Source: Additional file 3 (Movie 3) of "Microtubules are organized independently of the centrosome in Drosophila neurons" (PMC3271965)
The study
The authors use Drosophila sensory and motor neurons in living or fixed embryos and larvae to ask whether the centrosome has a role in organizing neuronal microtubules. They use live imaging, centriole duplication mutants, laser cutting of axons and laser ablation of the centriole.

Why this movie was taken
It shows an uninjured ddaE neuron, a class I dendritic arborization sensory neuron, in a living larva, without axon cutting or centriole ablation. EB1-GFP (green) binds growing microtubule plus ends, which can appear as moving spots called comets. RFP-Fzr marks the centriole. Left panel: colour image, mainly green EB1-GFP. Right panel: same field in inverted greyscale (dark = signal), probably the RFP-Fzr channel, though it is not labelled; the red arrow in the first frame points to a dark spot, taken to be the centriole. Confocal imaging; the printed clock runs from 0 to 113.40 s. Scale bar 10 µm.

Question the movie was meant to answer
Where in the cell body do growing microtubule ends appear and travel, relative to the position of the centriole?

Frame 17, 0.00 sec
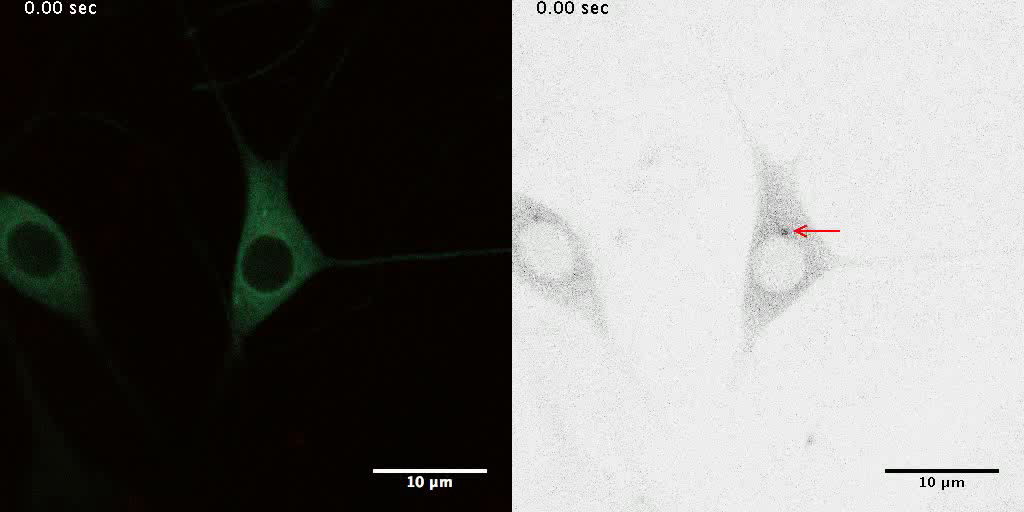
The ddaE neuron is a differentiated sensory cell that keeps polarized microtubule arrays in its dendrites and axon, and the question is whether its centriole still organizes the microtubules of the cell body. In many dividing animal cells, a centrosome gathers γ-tubulin around its centrioles and nucleates microtubules whose plus ends grow outward. EB1 binds only the growing ends, so an active centrosome should send out EB1-GFP comets repeatedly in a radial pattern. If nucleation is dispersed instead, comets should start throughout the cytoplasm and show no preference for the centriole.

At this moment EB1-GFP is mostly a diffuse cytoplasmic pool, largely kept out of the round nucleus and filling the bases of the neurites. The upper trunk and the thin lateral process are probably dendrites, and the tapering lower end probably leads to the axon. RFP-Fzr marks a single spot close to the nuclear edge, facing the upper trunk, and no EB1-GFP aster surrounds it. A few faint EB1-GFP puncta lie elsewhere, in the cytoplasm above the nucleus and along the cell's lower flank; they could be comets, but only movement can show that. The neighbouring neuron, perhaps the class I cell ddaD, has a similar diffuse pool. One optical section could miss ends growing above or below it.

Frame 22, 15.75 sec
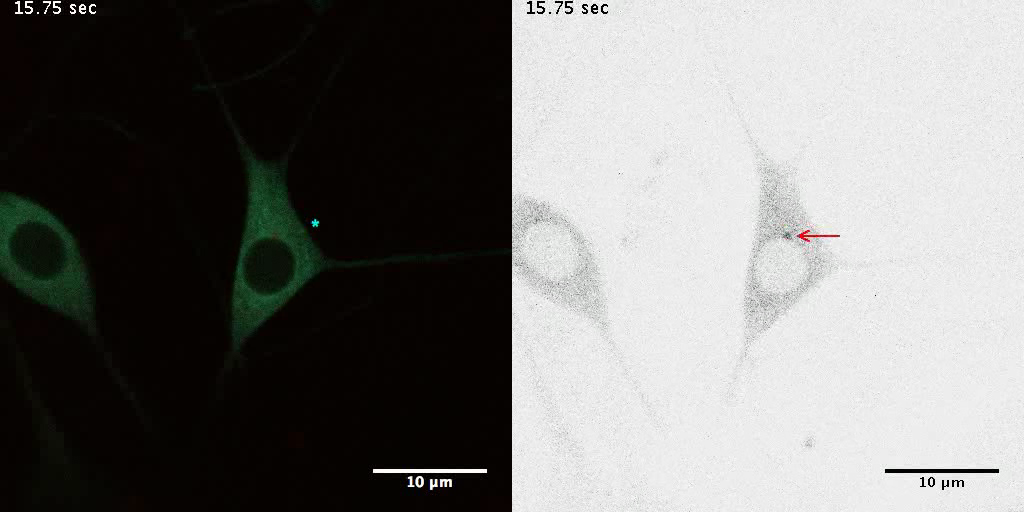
A growing microtubule end becomes visible at the cell edge rather than at the centriole. At 15.75 s a distinct EB1-GFP spot, the strongest local excess in the soma, appears under the membrane on the flank between the upper trunk and the lateral process, next to the authors' asterisk and about 2.8 µm from the RFP-Fzr spot. One position gives no heading, so where it started and which way it grows depend on the next frames.

The two EB1-GFP puncta present at the start do not behave as followable comets. The one above the nucleus, about 1.8 µm from the centriole, holds its place for 6 s and then fades, so it may be a stalled end or a small EB1-GFP aggregate rather than growth away from the centriole. The one on the lower flank fades within the same 6 s before any direction is clear.

RFP-Fzr stays at the nuclear edge facing the upper trunk, and no stream or ring of EB1-GFP comets leaves it. Sixteen seconds is short, though, so infrequent nucleation there could have been missed.

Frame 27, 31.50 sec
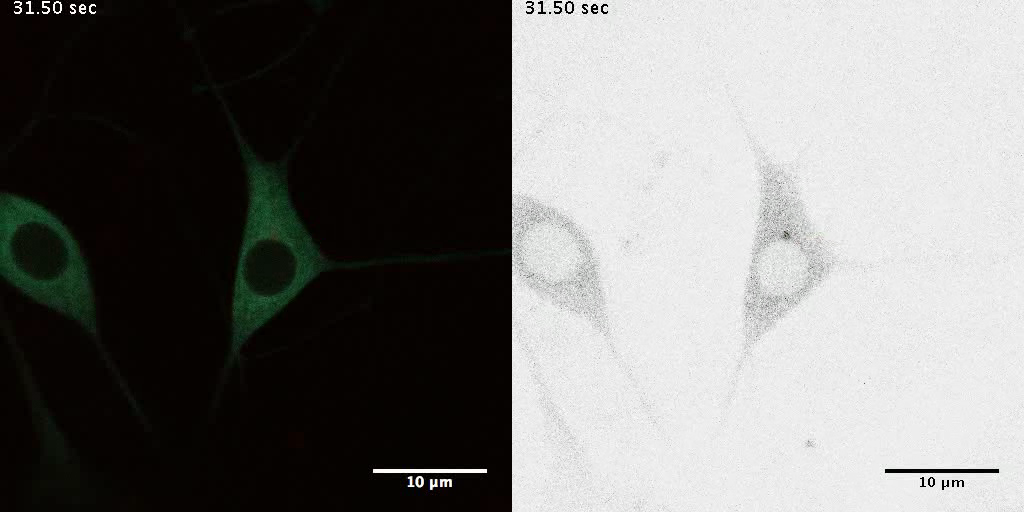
A microtubule is growing along the cell cortex toward the base of the lateral process, not fanning out directly from the centriole. The EB1-GFP spot seen at 15.75 s advances under the membrane of the flank at 18.9 and 22.05 s, covering about 2.3 µm in 6.3 s, or roughly 0.37 µm/s, and the authors' asterisk keeps pace with it. That steady advance over three frames is what a growing plus end should show. Its straight path, traced backward, runs up the flank and passes about 2.4 µm from the RFP-Fzr spot. Growing ends can follow the cortex in these cells, however, so the path alone does not reveal where the microtubule began, and no clear comet precedes it.

By 25 s the spot has faded at the base of the lateral process, a probable dendrite, and none can be followed into it, though the process is dim. In other work on these class I neurons, only 13 of 47 growing ends that approached a dendrite entered it (PMC7394546), so this end may have been stopped there, but one event cannot show that.

RFP-Fzr still marks the nuclear edge, with no EB1-GFP aster or outward stream around it.

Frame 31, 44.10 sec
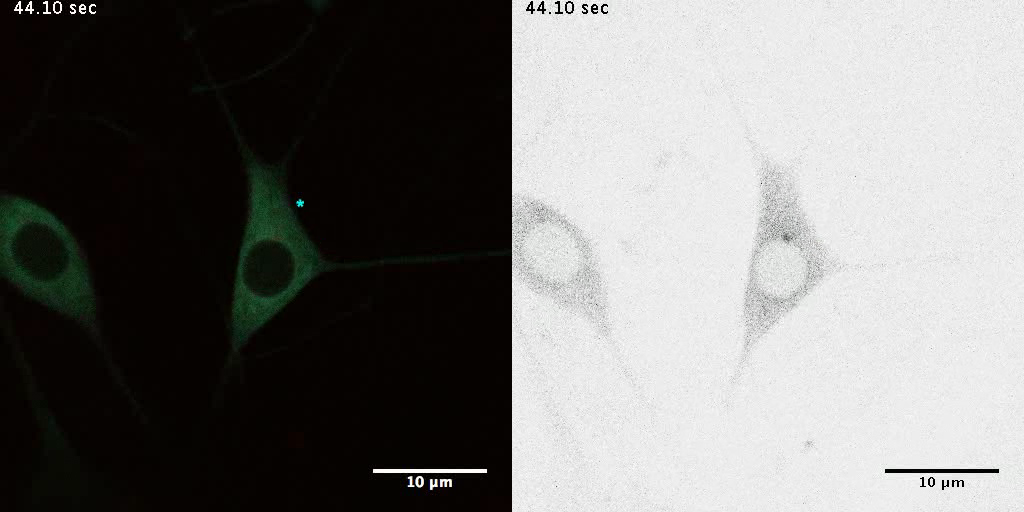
A second growing end, if the authors' marker is right, runs along the same flank in the opposite direction, away from where the first one was seen. Their asterisk appears at 37.8 s and climbs toward the upper trunk, covering about 1.4–1.5 µm in 6 s, roughly 0.23 µm/s, slower than the first but plausible for plus-end growth. Unlike the first end, this one has no EB1-GFP spot that rises clearly above the grain, so its heading rests on the marker.

The two paths do not overlap. They begin about 1 µm apart and some 22 s apart, then diverge, so they may share a source near that stretch of cortex. In other work, microtubules in class I cell bodies start from scattered Golgi stacks and from other sites (PMC7394546), and a stack there would fit, but Golgi is not labelled here. The starting stretch is also roughly the part of the flank nearest the centriole, about 2.7 µm away. Ends from the centriole could have reached the cortex and turned either way along it, although no comet is seen crossing that gap.

RFP-Fzr stays at the nuclear edge with no EB1-GFP aster. Two marked tracks cannot exclude occasional nucleation there.

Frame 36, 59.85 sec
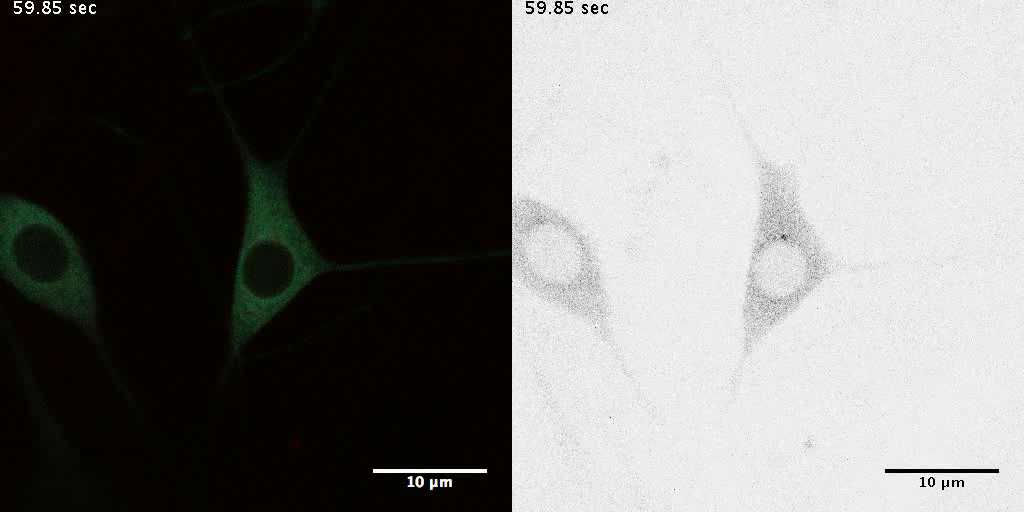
The soma shows no new microtubule growth that I can identify in these 16 seconds, around the centriole or elsewhere. The second marked end is no longer flagged by 47 s. It may have paused, begun to shrink and lost its EB1, or left the focal plane, and I cannot see it continue into the upper trunk. EB1-GFP otherwise stays diffuse, with only grain-like flicker.

The quiet around the centriole is informative because RFP-Fzr still marks it at the nuclear edge, so the optical section still passes through or near it. In many dividing cells, an active centrosome would release many plus ends in this time. A minute without a visible aster therefore makes frequent nucleation here unlikely, and fits a centriole that has probably lost most of its nucleating material. Faint, isolated comets could still be hidden in the bright EB1-GFP pool, so rare nucleation remains possible.

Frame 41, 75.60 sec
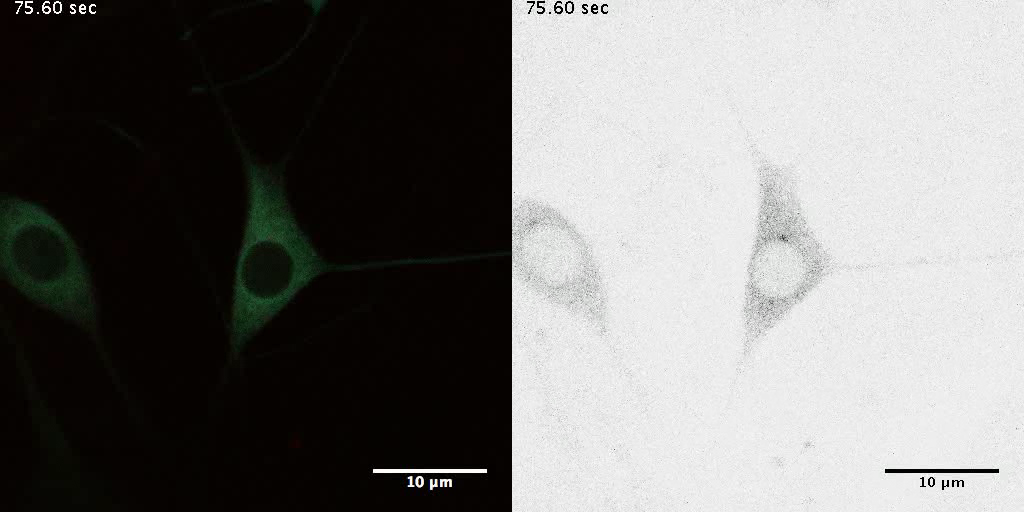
The soma still sends out no recognizable EB1-GFP comets from the centriole, and no microtubule end elsewhere in the cell body can be followed from one frame to the next. EB1-GFP stays a diffuse, nucleus-excluded pool with grain-level flicker, and no authors' marker flags a growing end here. Two marked ends in about 75 s probably undercounts growth, because a soluble EB1 pool this bright can hide single comets.

RFP-Fzr keeps the centriole at the nuclear edge facing the upper trunk, so it appears to be held there, perhaps by linkage to the nuclear envelope, though this movie cannot test that. Its spot is weaker by 72–76 s while the lateral process becomes easier to trace, which fits a small focal shift better than loss of the centriole. The absence of an aster is therefore slightly weaker evidence at the end of this interval than during the first minute.

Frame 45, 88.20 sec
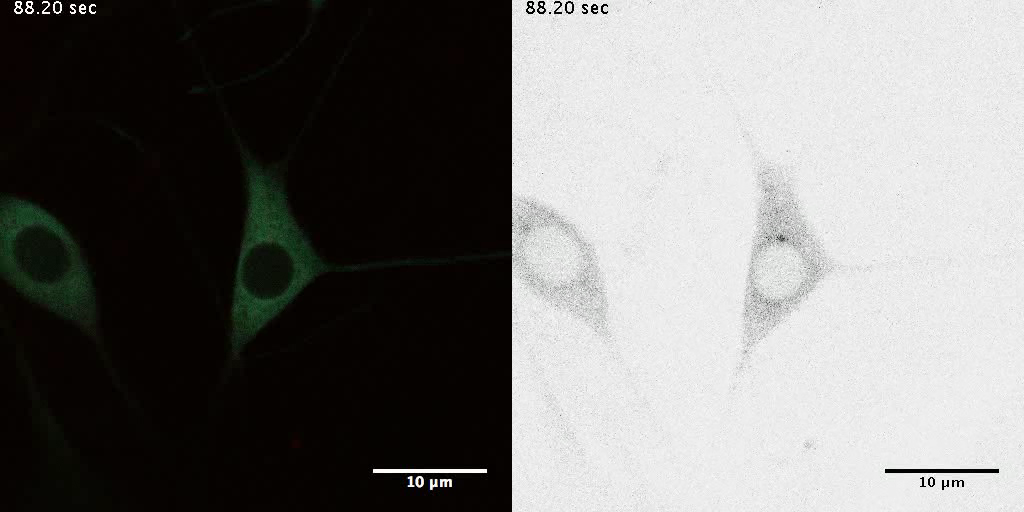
The centriole is still present at the nuclear edge and still sends out no visible EB1-GFP aster or stream. RFP-Fzr is again a compact, distinct spot there by 79 s and stays so to 88 s, so its weakening lasted only a few seconds and fits a small change of focus or noise, not loss of the centriole. With the centriole back in clear view, the lack of surrounding comets regains its weight as evidence against frequent nucleation.

RFP-Fzr reports where the centriole is, not whether it carries γ-tubulin or other nucleating material. A structure that persists without organizing microtubules is therefore quite possible, and fits this neuron so far, but the movie cannot show what the centriole has lost. In other work on ddaE and its neighbours, the γ-tubulin puncta of the soma sit on Golgi stacks (PMC7394546). Elsewhere in the soma, EB1-GFP remains diffuse and no growing end can be followed or is flagged, so these 13 seconds add nothing about where the cell's microtubules do start.

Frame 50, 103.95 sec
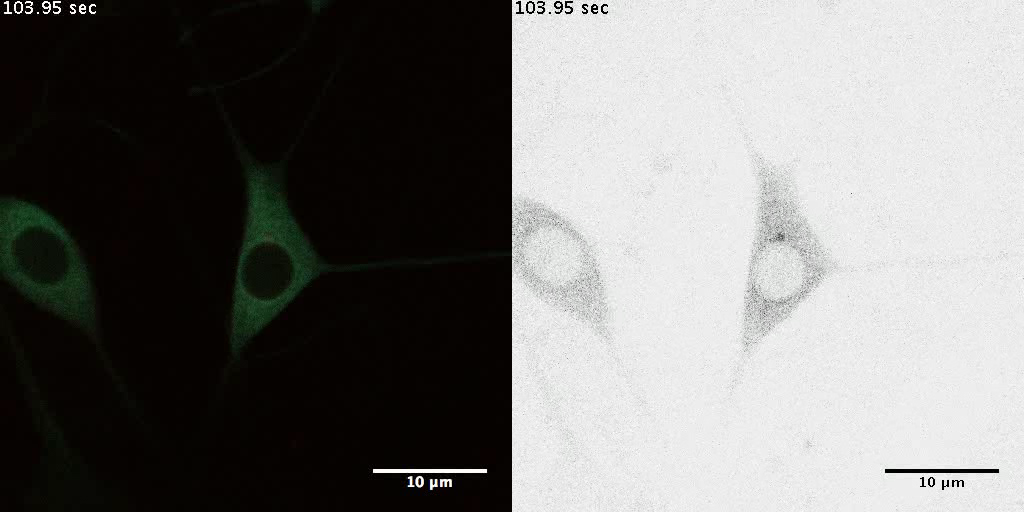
The neuron did not visibly change its microtubule behaviour over these 16 seconds: no EB1-GFP aster or outward stream forms at the centriole, and no growing end can be followed or is flagged elsewhere in the soma. RFP-Fzr stays at the nuclear edge facing the upper trunk, distinct near 98 s, fainter at 101 s and visible again at 104 s, a flicker better explained by focus or noise than by change in the centriole.

The quiet probably does not mean that growth has stopped. At the 0.24–0.4 µm/s estimated from the marked ends, a comet would move about 0.8–1.3 µm between these frames, so a bright one should be trackable; contrast against soluble EB1-GFP is the likelier limit. A mature neuron may also hold many stable microtubules, which EB1 does not mark. The steady cell shape fits maintenance of an existing array, but its nucleation sites remain unseen.

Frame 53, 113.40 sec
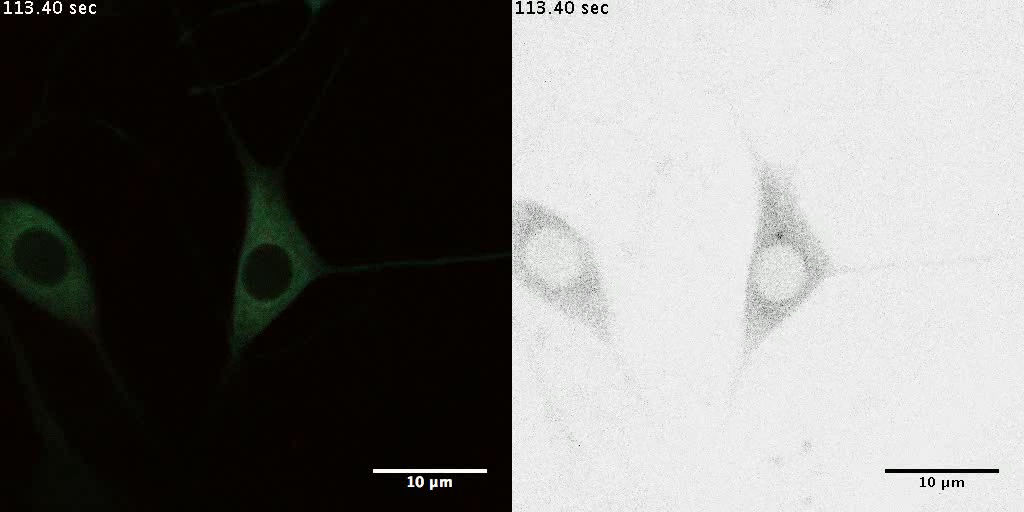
The neuron ends the movie as it began, with its centriole parked at the nuclear edge and no EB1-GFP aster or outward stream around it. RFP-Fzr marks the centriole through these last 9 seconds, somewhat fainter at 110–113 s, and no growing end can be followed or is flagged elsewhere in the soma.

The missing aster counts against a focused array at the centriole. An end as bright as the first marked one should have stood out from the soluble EB1-GFP in most frames, and none is seen moving away from the centriole at any time. Dimmer ends, like the second marked one, would be lost in the pool, so scattered or weak nucleation there is less firmly excluded.

The best positive evidence is the first marked end, an EB1-GFP spot that ran along the cortex toward the lateral process; the second, running the other way, rests on the authors' marker. Neither path points straight back to the centriole, but both follow the cell edge, which could have turned them. They fit dispersed nucleation, or growth from existing microtubules, without proving it. Only removing the centriole could test whether the array needs it.

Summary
This ddaE neuron is a differentiated cell that appears to be maintaining an existing microtubule array, with no visible sign that its centriole is a dominant organizer. RFP-Fzr marks the centriole beside the nucleus, facing the upper, probably dendritic, trunk, from 0 to 113.40 s. Its brief dimming at 72–76 s, recovered by 79 s, fits a change of focus or noise. EB1 binds growing plus ends, so a strong centrosome should send out comets repeatedly, yet no EB1-GFP aster or outward stream forms there.

The authors' asterisks flag two growing ends. From 15.75 to 22.05 s, an EB1-GFP spot runs under the membrane of one flank toward the lateral process at roughly 0.37 µm/s, then fades at its base. From 37.8 to 44.1 s, a second marked end climbs the flank toward the upper trunk at roughly 0.23 µm/s, but no EB1-GFP spot stands out beside that marker. A bright punctum above the nucleus stays in place for the first 6 s and fades. After 47 s I can follow no growing end, probably because soluble EB1-GFP hides dim comets. The cell's shape stays steady throughout.

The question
The movie answers the question partly. One growing end is seen directly, at 15.75–22.05 s; it first appears at the cortex about 2.8 µm from the centriole and travels along the cell edge. A second is marked at 37.8–44.1 s, starting about 1 µm farther up the flank and diverging from the first. Neither path points straight back to the centriole, and no EB1-GFP aster surrounds the RFP-Fzr spot at any time. A comet as bright as the first should have been visible near the centriole in most frames, so a strong, focused array there is unlikely.

Where ends first form remains unresolved. Both paths follow the cell edge, beginning near the part of the flank closest to the centriole, and the cortex could have redirected ends that started elsewhere. One optical section misses other depths, and dim comets are lost in soluble EB1-GFP. Occasional nucleation at the centriole is therefore not excluded, and this uninjured cell cannot show whether the centriole is needed.

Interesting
1. The centriole stays beside the nucleus, facing the upper trunk, for nearly two minutes. It may be tethered to the nuclear envelope, or merely confined by crowded cytoplasm. The position is clear, the tether a guess. Depleting LINC-complex proteins, or comparing centriole position across many ddaE cells, would test this.

2. The two marked ends start about 1 µm apart on one flank and diverge, so a local source such as a Golgi stack might lie there. In other work on class I neurons, growing ends start from somatic Golgi stacks as well as other sites (PMC7394546). Confidence is low, with one clear track and one marked track. Faster volumetric EB1-GFP imaging with a Golgi marker could map origins and headings.

3. The RFP-Fzr channel also shows a diffuse, nucleus-excluded signal resembling EB1-GFP. Fzr activates the APC/C ubiquitin ligase, so a soluble cytoplasmic pool could act away from the centriole. The pattern is clear, but GFP bleed-through is at least as likely. Imaging each reporter alone would separate these, and fzr loss in ddaE could then test function.

